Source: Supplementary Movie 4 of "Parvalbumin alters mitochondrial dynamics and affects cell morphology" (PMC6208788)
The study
The authors use MDCK cells, a dog kidney epithelial line, to test whether the level of the calcium-binding protein parvalbumin matters for mitochondria, cell shape and cell motility. They compare three lines: parental control cells without detectable parvalbumin, cells made to express parvalbumin, and those expressing cells with parvalbumin knocked down again by shRNA.

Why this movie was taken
It is the control (C-MDCK) example in a set of three motility movies, one per line; the frames do not name the line, and the match rests on the file number and caption. Cells were seeded in a 96-well plate and filmed immediately afterwards in an IncuCyte live-cell imager at 20x. The image is transmitted light (called brightfield or phase contrast in the paper), in grey, with no fluorescent marker. There is a single panel within a dark border, with a printed clock from 00:00 to 02:00 h, one image every 5 min (25 frames). Scale bar 50 µm.

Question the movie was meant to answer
What do the shape, size and position of a control MDCK cell do during the first 2 h after seeding?

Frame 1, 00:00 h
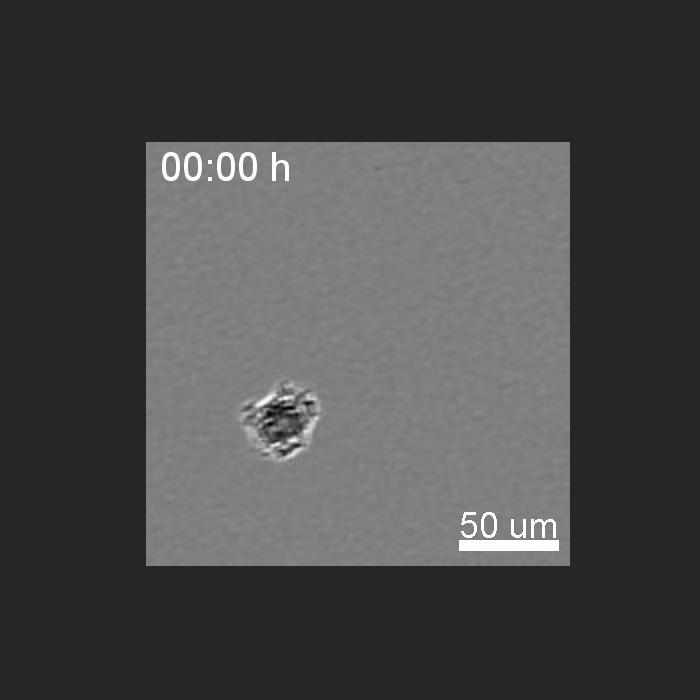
A single MDCK cell, an epithelial cell from dog kidney tubule, has settled alone on the plastic, with no neighbour in view to form cadherin junctions with. Such a cell normally attaches through integrins, then pushes its margin outward by actin polymerisation in lamellipodia, while adhesions anchor the new edge and actomyosin contraction pulls back against it. If protrusion outweighs contraction all round, the cell spreads in place; if one side wins, the cell polarises and crawls. Calcium tunes both contraction and adhesion turnover, and mitochondria help buffer it and supply ATP, so parvalbumin, a calcium buffer, could plausibly shift the balance. This cell should be the control without detectable parvalbumin, giving the baseline for the other two lines.

At clock zero the cell already appears to be attached and in early spreading: it measures roughly 40 µm across, well beyond the 15 µm or so typical of a rounded, suspended MDCK cell. Its centre is dense and strongly contrasted, probably the still-thick body holding nucleus and organelles, and short lobes project from several sides, likely ruffles or small protrusions. No single side dominates, so the cell has no clear front yet. Whether it moves cannot be judged from one frame.

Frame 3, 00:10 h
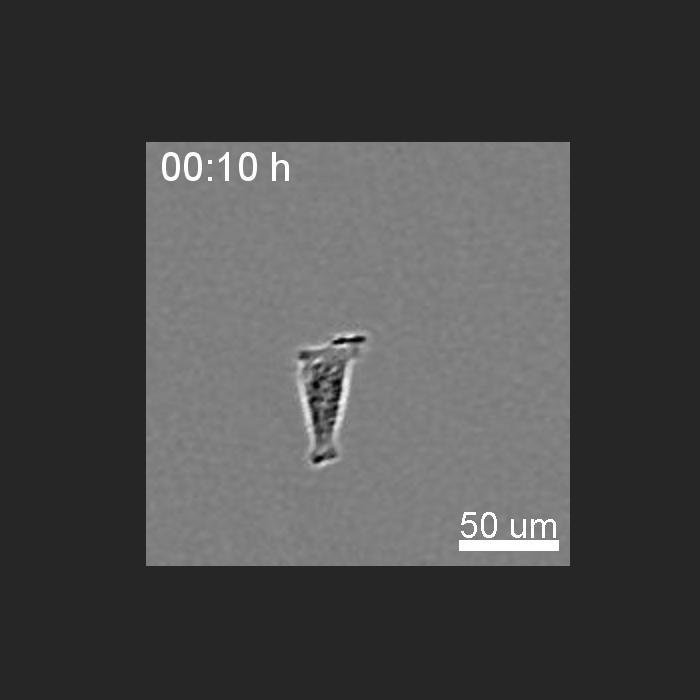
The MDCK cell breaks symmetry and polarises: within 5 min its lobed outline becomes a triangle with two corners on one side and a narrow point opposite, and by 10 min it is a wedge about 65 µm long. The broad end, roughly 35 µm across, probably serves as the front. There a thin, lamella-like margin ends in strongly contrasted bars, likely actin ruffles folding up. The narrow end keeps a small foot that reaches about 8 µm further out between 5 and 10 min. It is extending, not trailing, so the cell is stretching at both ends rather than spreading evenly, and the smooth, taut flanks suggest actomyosin pulling between those ends.

The cell body has moved about 14 µm over the plastic in 10 min; faint marks fixed to the plastic show that stage drift supplies the rest of the apparent shift and the foot's apparent sideways slide. Whether the rear now retracts will distinguish crawling from simple two-ended stretching.

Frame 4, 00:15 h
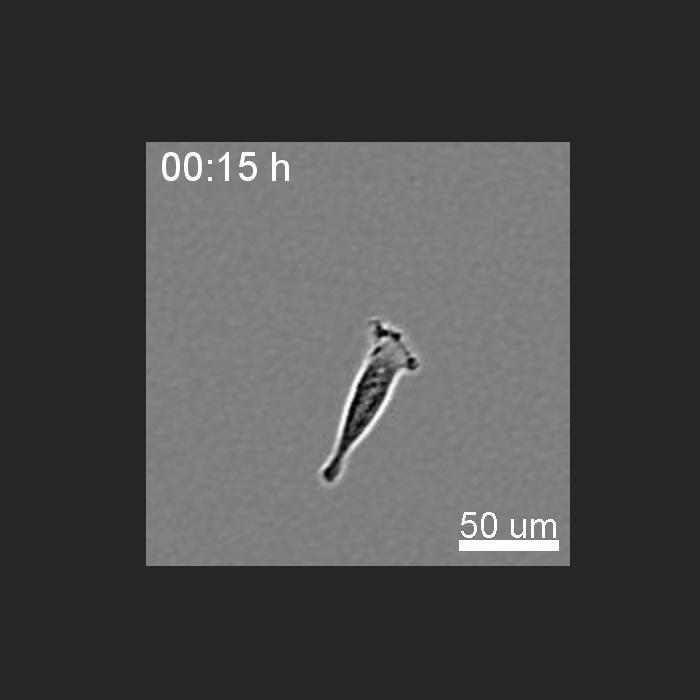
The MDCK cell drives its front forward and sideways while its rear still holds, so it lengthens and swings instead of completing a crawling step. Relative to marks on the plastic, the broad end advances nearly 30 µm, toward the side where it carried its strongest ruffle at 10 min, while the narrow end stays within about 6 µm of its place. The long axis therefore turns by roughly 20°, and the cell stretches from about 65 to nearly 80 µm, with its body drawn about 20 µm after the front.

At the front, a thin lamella now spans two dense corners, probably folded ruffles or adhesion sites, with a slightly concave edge between them as expected when tension pulls between anchor points. The rear has drawn out into a stalk about 5 µm wide ending in a knob, likely a persistent adhesion under actomyosin load. With the rear unretracted, two-ended stretching fits better so far; a sudden recoil would show that the anchor has failed.

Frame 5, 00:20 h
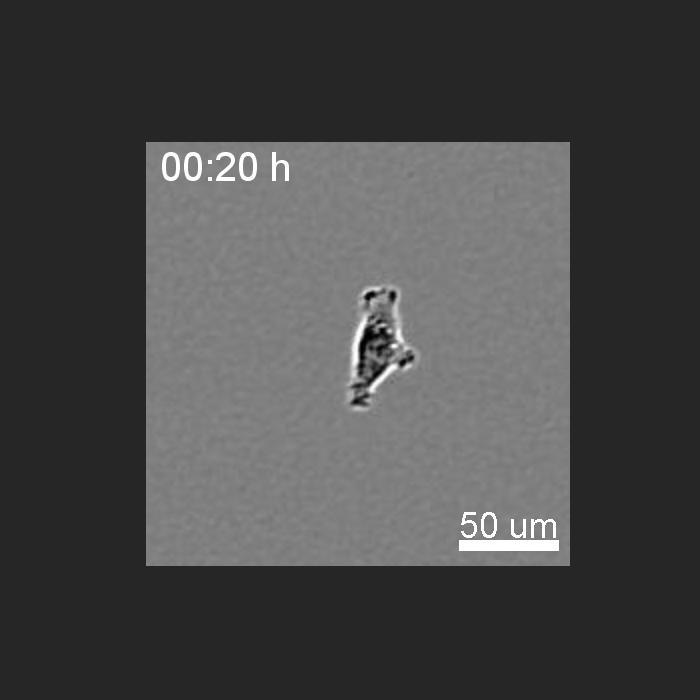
The MDCK cell lets go at the rear and pulls its body forward, completing the crawling step it had been holding back. The stalk and its knob are gone; the trailing end now lies about 40 µm closer to the front as a blunt, ruffled stub, and the cell has shortened to roughly 60 µm. The rear adhesion probably failed under actomyosin load, though the 5 min interval hides whether it snapped or peeled away. Two-ended stretching, favoured earlier, was therefore a phase of crawling.

One front corner has barely moved (about 4 µm), so it probably remains an adhesion and is now a side foot as the body draws level with it. Its steadiness also makes stage drift an unlikely cause of this step. Beyond it, the other part of the front advances by about 15 µm as a narrow lamella with dense corners. The straight edge between side foot and rear suggests tension, so the rear has probably re-anchored, or is still partly held.

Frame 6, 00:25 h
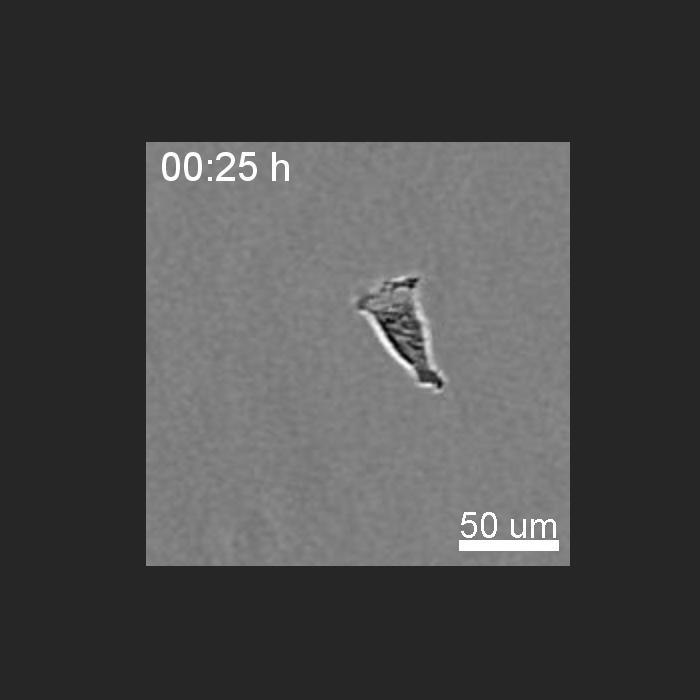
The MDCK cell drops its old rear and carries its body past its side foot, which takes over as the tail. The previous trailing stub has gone from its place, probably because its adhesion failed and actomyosin retracted it. The new dense tail begins at the side foot's site and reaches about 12 µm beyond the foot's old tip. That foot therefore seems to have held close to its place on the plastic since it was a front corner at 15 min, while spreading outward under load. The old rear swinging across some 38 µm is possible but much less likely. With the rear free, the body moves about 17 µm toward the front, so the cell advances as well as reorients.

Meanwhile the front fans from about 11 to 28 µm wide: one corner moves about 8 µm to the side and the other about 13 µm forward and out, and a thin lamella with a ruffled edge lies between them. Oblique lines now cross the body, perhaps membrane folds or actin bundles under tension; transmitted light can't distinguish them.

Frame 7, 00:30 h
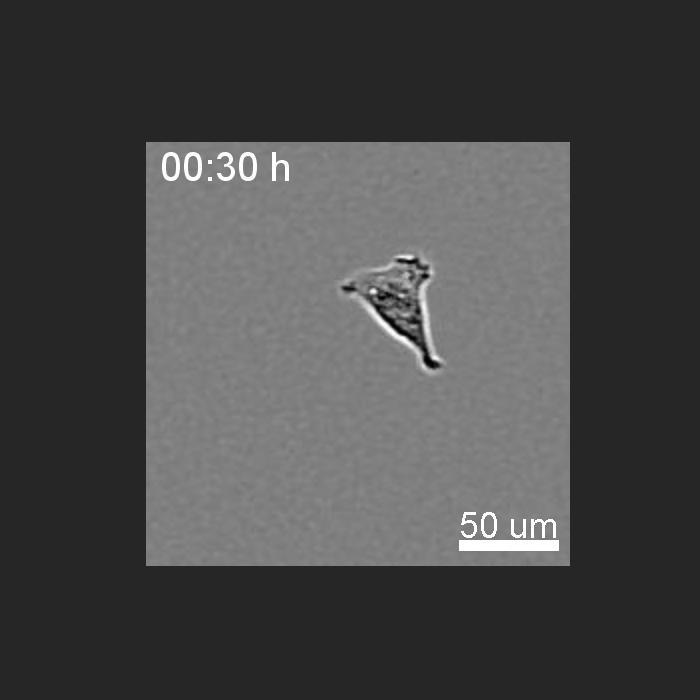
The MDCK cell pushes its front outward while its tail stays put, so it is protruding against a held anchor rather than moving as a whole. Relative to marks on the plastic, the tail knob stays within about 3 µm, the front ruffle advances about 5 µm and the body shifts about 5 µm; the larger shared shift of front and tail is mostly stage drift. The cell remains roughly 55 µm long. The front corners spread from about 30 to 40 µm apart, as one extends sideways into a pointed foot and the other carries a folded ruffle.

The margin between them is thin and concave, probably held taut between two adhesion sites. The tail narrows to a compact knob, consistent with load concentrating on a shrinking adhesion. The oblique lines have given way to a more granular body with a few bright spots, perhaps vesicles, so those lines were probably transient folds rather than stable actin bundles. With two front corners diverging, the cell may next have to choose between them.

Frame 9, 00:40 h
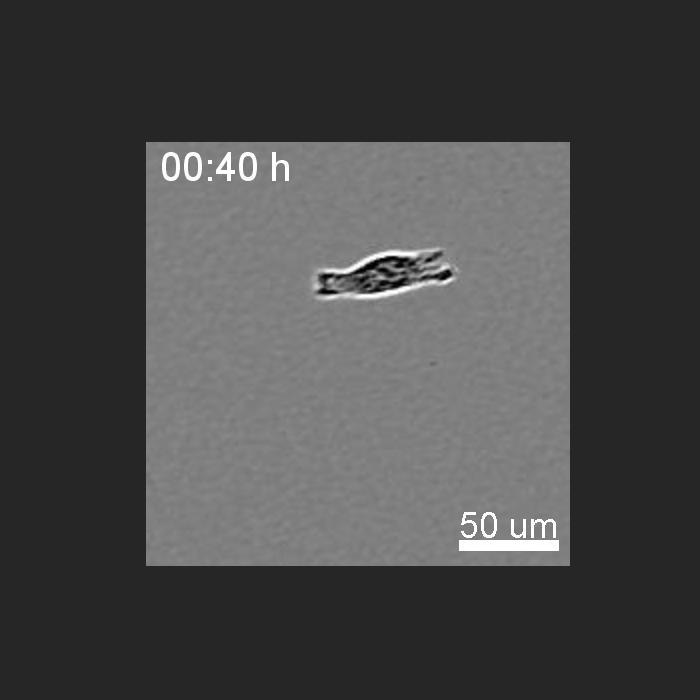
The MDCK cell keeps both diverging front corners and gives up its tail instead, turning from a three-cornered crawler into a two-ended spindle. By 35 min the tail's foot lies about 25 µm sideways, so its long-held adhesion has slid or been replaced; by 40 min it is gone and that flank is smooth, about 30 µm closer to the front. The corners meanwhile move from about 41 to 67 µm apart, each advancing 10–12 µm by 35 min and then mainly at the corner opposite the side foot.

Opposed protrusions probably pull against each other, while actomyosin draws the released tail into the body. The body looks narrower and more strongly contrasted, consistent with thickening. From 35 min a speck lies within about 4 µm of where the tail knob stood at 30 min, on plastic that was bare before the cell arrived. It is probably membrane torn off with the adhesion, as migrating cells are known to leave retraction fibres behind a trailing edge (PMC11081009), though debris is possible.

The cell shifts about 16–20 µm over the plastic in 10 min, mostly with tail withdrawal. Both ends carry paired, dense prongs, so neither is clearly the front.

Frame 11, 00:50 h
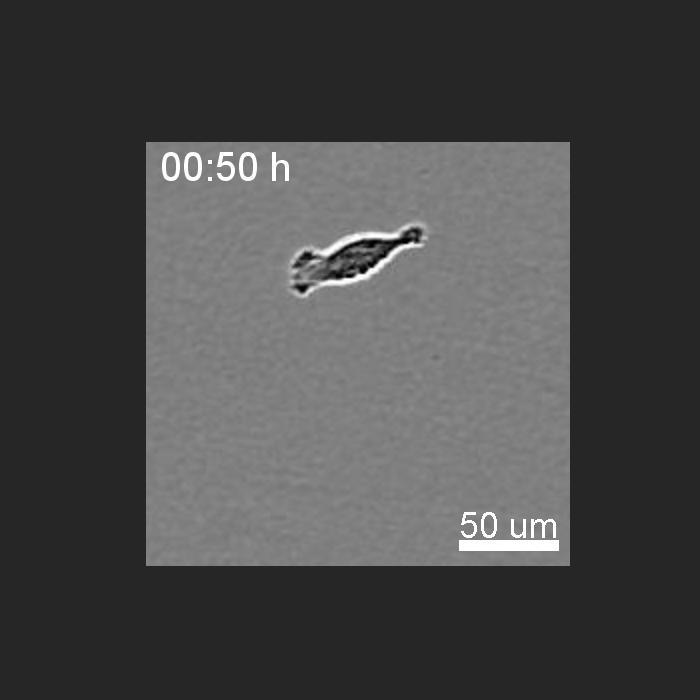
The MDCK cell resolves its two-ended tug-of-war: the squared end becomes the front and the forked end becomes the rear. Protrusion comes first: by 45 min the squared end reaches out about 10 µm and flares while the tip of the longer opposite prong stays put, stretching the cell from roughly 67 to 78 µm. By 50 min that tip has gone, leaving a narrow stalk and knob near the other prong, and the body has moved about 14 µm toward the front. One rear adhesion probably failed while its neighbour took the load, letting actomyosin pull the body forward and turn the long axis by roughly 15–20°.

The front widens from about 11 to 20 µm, with a thin lamella between dense, probably ruffled corners. Specks beside the cell, including the possible membrane remnant, shift together by only about 3 µm, so drift explains little of this step. The surviving knob suggests the rear is still held.

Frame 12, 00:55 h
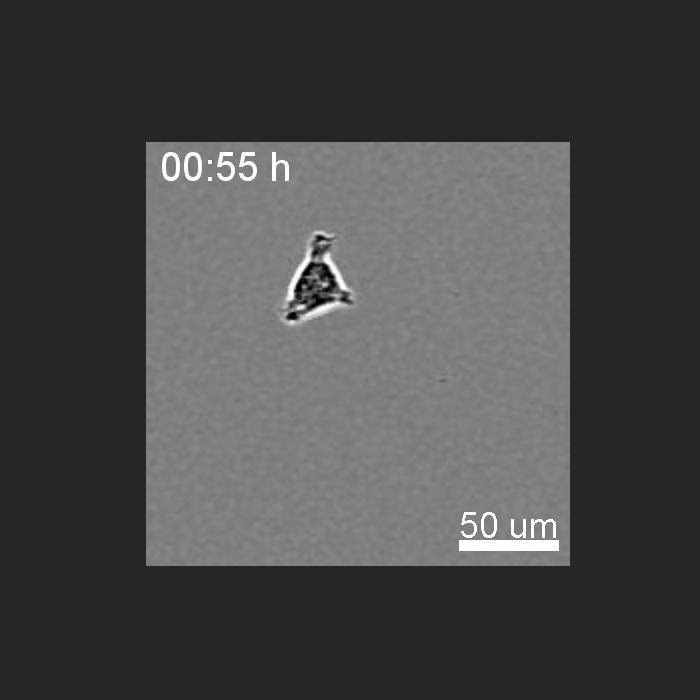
The MDCK cell loses its last rear hold and recoils into its front, the release that the surviving knob had been delaying. The stalk and knob are gone, and the trailing corner is now a short stub about 45 µm from the old knob, so the rear adhesion probably failed and actomyosin hauled the tail in. The cell shortens from about 70 to 45 µm and its covered area drops by about a quarter, while its body looks compact and granular with a strong halo, as if it has thickened.

Meanwhile the front splits rather than advancing as one sheet: its two corners, about 17 µm apart at 50 min, are probably the two now about 42 µm apart, one drawn out into a narrow neck with a ruffled tip. The taut edge from the other corner to the stub suggests renewed tension.

The body moves about 20 µm toward the front over the plastic. Two marks near the cell shift together by about 12 µm in another direction, so that part is stage drift and the recoil is the cell's own.

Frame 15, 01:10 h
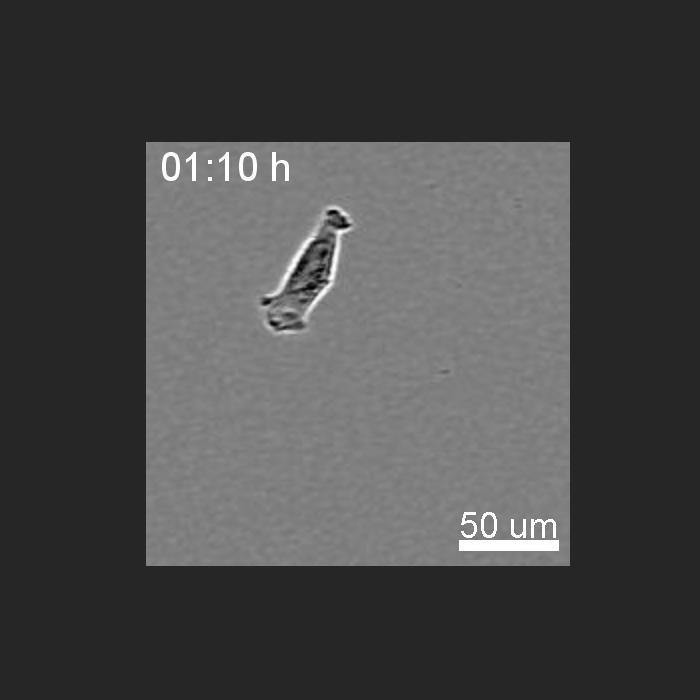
The MDCK cell trades travel for a three-way contest, then drops one arm and ends as a spindle, with its body within about 6 µm of where it began. By clock 01:00 all three corners push outward. Even the trailing stub reverses by about 10 µm and opens into a thin, ruffled paddle, so the rear was only temporarily quiet. The body loses its dense look and halo as the cell's covered area grows by about 80% by 01:05, consistent with flattening as material moves into the arms.

By 01:05 the neck tip and paddle largely hold while the opposite front corner broadens. By 01:10 the paddle is gone, its flank about 20 µm inward and smooth, and the covered area falls by almost a fifth. Its adhesions probably failed under tension from the other two arms, as at 40 min. The cell is now roughly 60–65 µm long, with a compact tip opposite a wider lamella with a dense margin; that lamella is the likelier next front. Marks on the plastic shift 6–7 µm between frames, but relative to them the body has still hardly moved.

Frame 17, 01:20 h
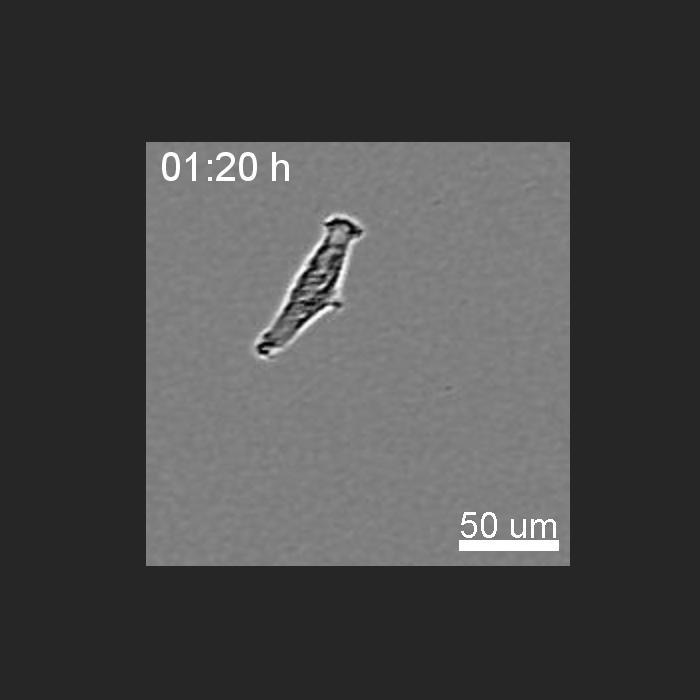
The MDCK cell stretches between two opposed ends without travelling, while the roles of those ends begin to reverse. It lengthens from roughly 65 to 80 µm. Two specks either side of it shift together by about 8 µm overall, mostly after 01:15, closely matching the body's displacement, so the body has essentially stayed put relative to the plastic.

By 01:15 both ends push outward, and the lamella I called the likelier next front forms a paddle about 20 µm across. By 01:20 it has narrowed to a dense, probably folded tip as one corner disappears. The opposite tip widens into a fan about 20 µm wide with a ruffled margin, so it now looks the better candidate front. Probably one paddle adhesion failed while its neighbour held.

A short new foot juts from the flank that lost its paddle earlier, so that side can protrude again. Cross-body lines return, consistent with recurring folds, though actin bundles remain possible.

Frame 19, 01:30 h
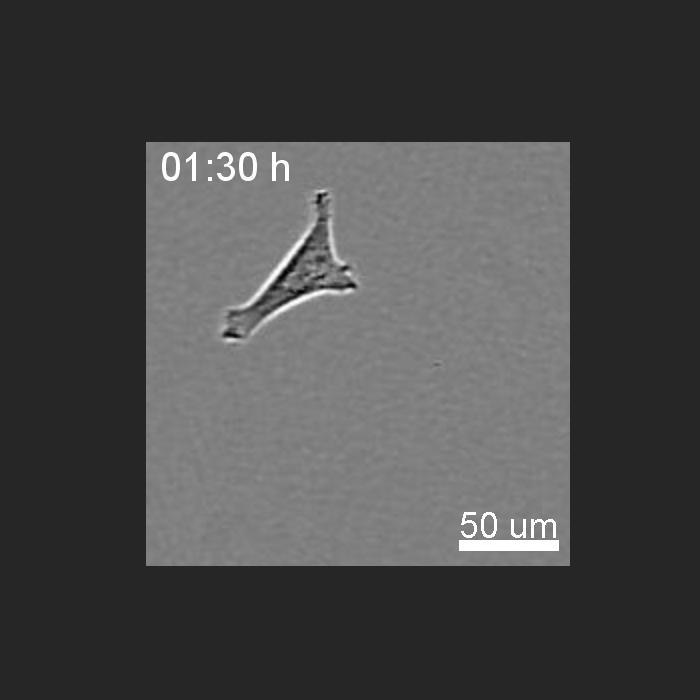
The MDCK cell returns to a three-armed pull, extending its small flank foot into a full arm instead of committing to the fan I called the better candidate front. By 01:25 that fan has collapsed to one dense tip, so one corner's adhesion probably failed. The opposite tip reopens into a paddle, about 12 µm wide by 01:30, and the flank foot forks and broadens. By 01:30 the former fan is a thin neck with a small ruffled knob, whose tip lies about 13 µm to the side of and beyond its 01:25 position, so this end has probably protruded afresh rather than only being drawn thin by tension.

The remnant speck and a second mark shift together by about 13 µm, mostly after 01:25, which is stage drift. Relative to them the flank foot advances about 15 µm, whereas the body moves only about 4–7 µm. The concave margins between arms suggest tension between adhesions. The cross-body lines fade as the cell becomes triangular, favouring transient folds over stable bundles. The cell again reshapes more than it travels.

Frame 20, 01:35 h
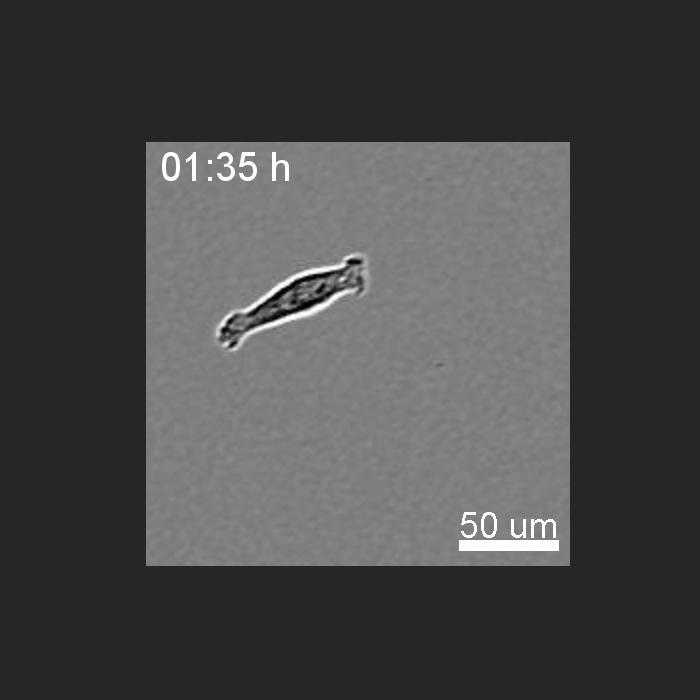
The MDCK cell drops the thin neck and falls back to a two-ended spindle, so the flank foot it built over the previous 15 min takes over as one of its two ends. The neck and knob are gone, and the flank there is now smooth, roughly 40 µm back from the old tip. The marks on the plastic move by less than 3 µm, so drift does not explain this. The neck's adhesion probably failed and actomyosin pulled it in, as with the arms lost around 40 and 70 min; even a newly extended end can thus be lost within 5 min.

The flank foot holds within about 5 µm and widens from about 10 to 15 µm between dense corners, while the opposite end forks and stays within a few µm. The body shifts about 12 µm, mainly through lost area: the cell covers almost a quarter less plastic, and its stronger edge contrast suggests thickening. With both ends anchored, neither is clearly the front.

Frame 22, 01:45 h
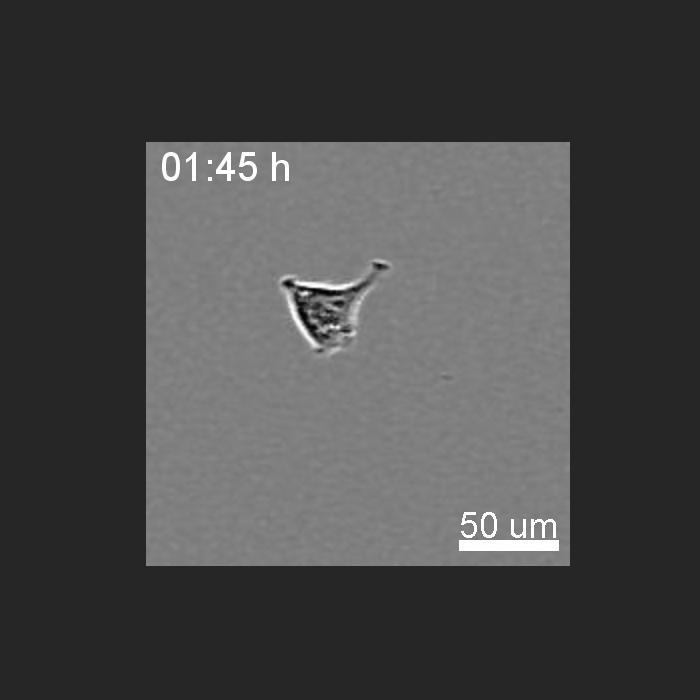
The MDCK cell stretches to its longest so far, then loses the forked end and rebuilds itself around the flank foot. By 01:40 both ends reach outward and the spindle lengthens from about 80 to 95 µm. The fork widens to about 15 µm while the flank foot narrows to a single tip, so the broader end was not the better anchored.

By 01:45 the fork is gone. The nearest remaining corner lies about 40 µm inward, probably because the fork's adhesions failed and actomyosin recoiled that arm. That corner could be a retracted prong or a new foot. The flank-foot tip shifts about 4 µm, much like the speck (5–6 µm), so it probably held to the plastic as the body moved roughly 10 µm relative to the speck.

Protrusion has also turned sideways: a ruffled margin about 20 µm wide now pushes from a previously smooth flank, making it the likelier next front. The opposite edge is concave, suggesting tension between two anchored corners.

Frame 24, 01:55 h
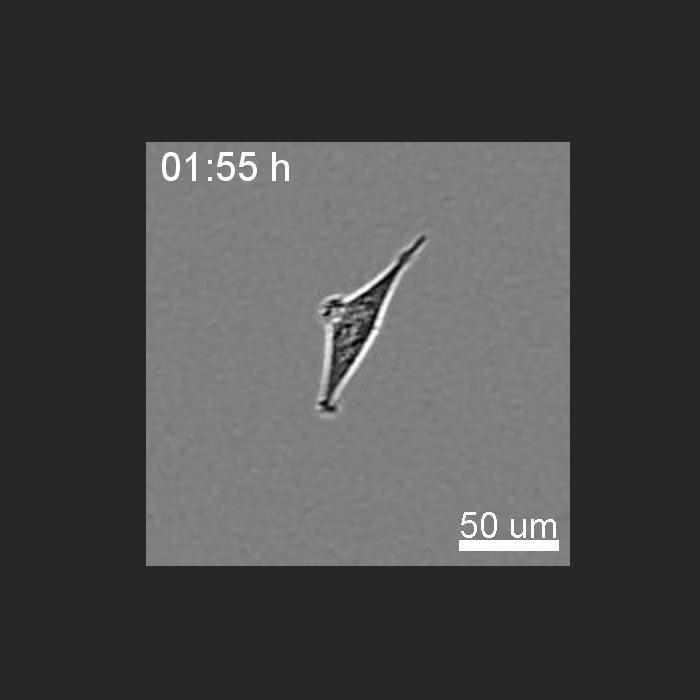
The MDCK cell drops a third anchor and stretches back into a spindle as long as the one at 01:40. By 01:50 the non-stalked corner has gone, leaving a smooth flank about 20 µm inward, so one of the two corners I took as anchored has probably failed, letting actomyosin draw the body toward the remaining ends. The stalk tip stays within about 5 µm and opens into a ruffled fan. The sideways margin I favoured as front advances about 7 µm as a thin lamella.

By 01:55 both ends have pushed outward by about 20 µm, lengthening the cell from roughly 63 to 98 µm. Drift cannot produce such opposed movement. Each end also narrows, the fan to a spike and the lamella to a small dense foot, probably as tension gathers on fewer adhesions.

The favoured margin has thus become one of two competing ends. A new ruffle on the recently smooth flank shows that protrusion can restart there within 5 min.

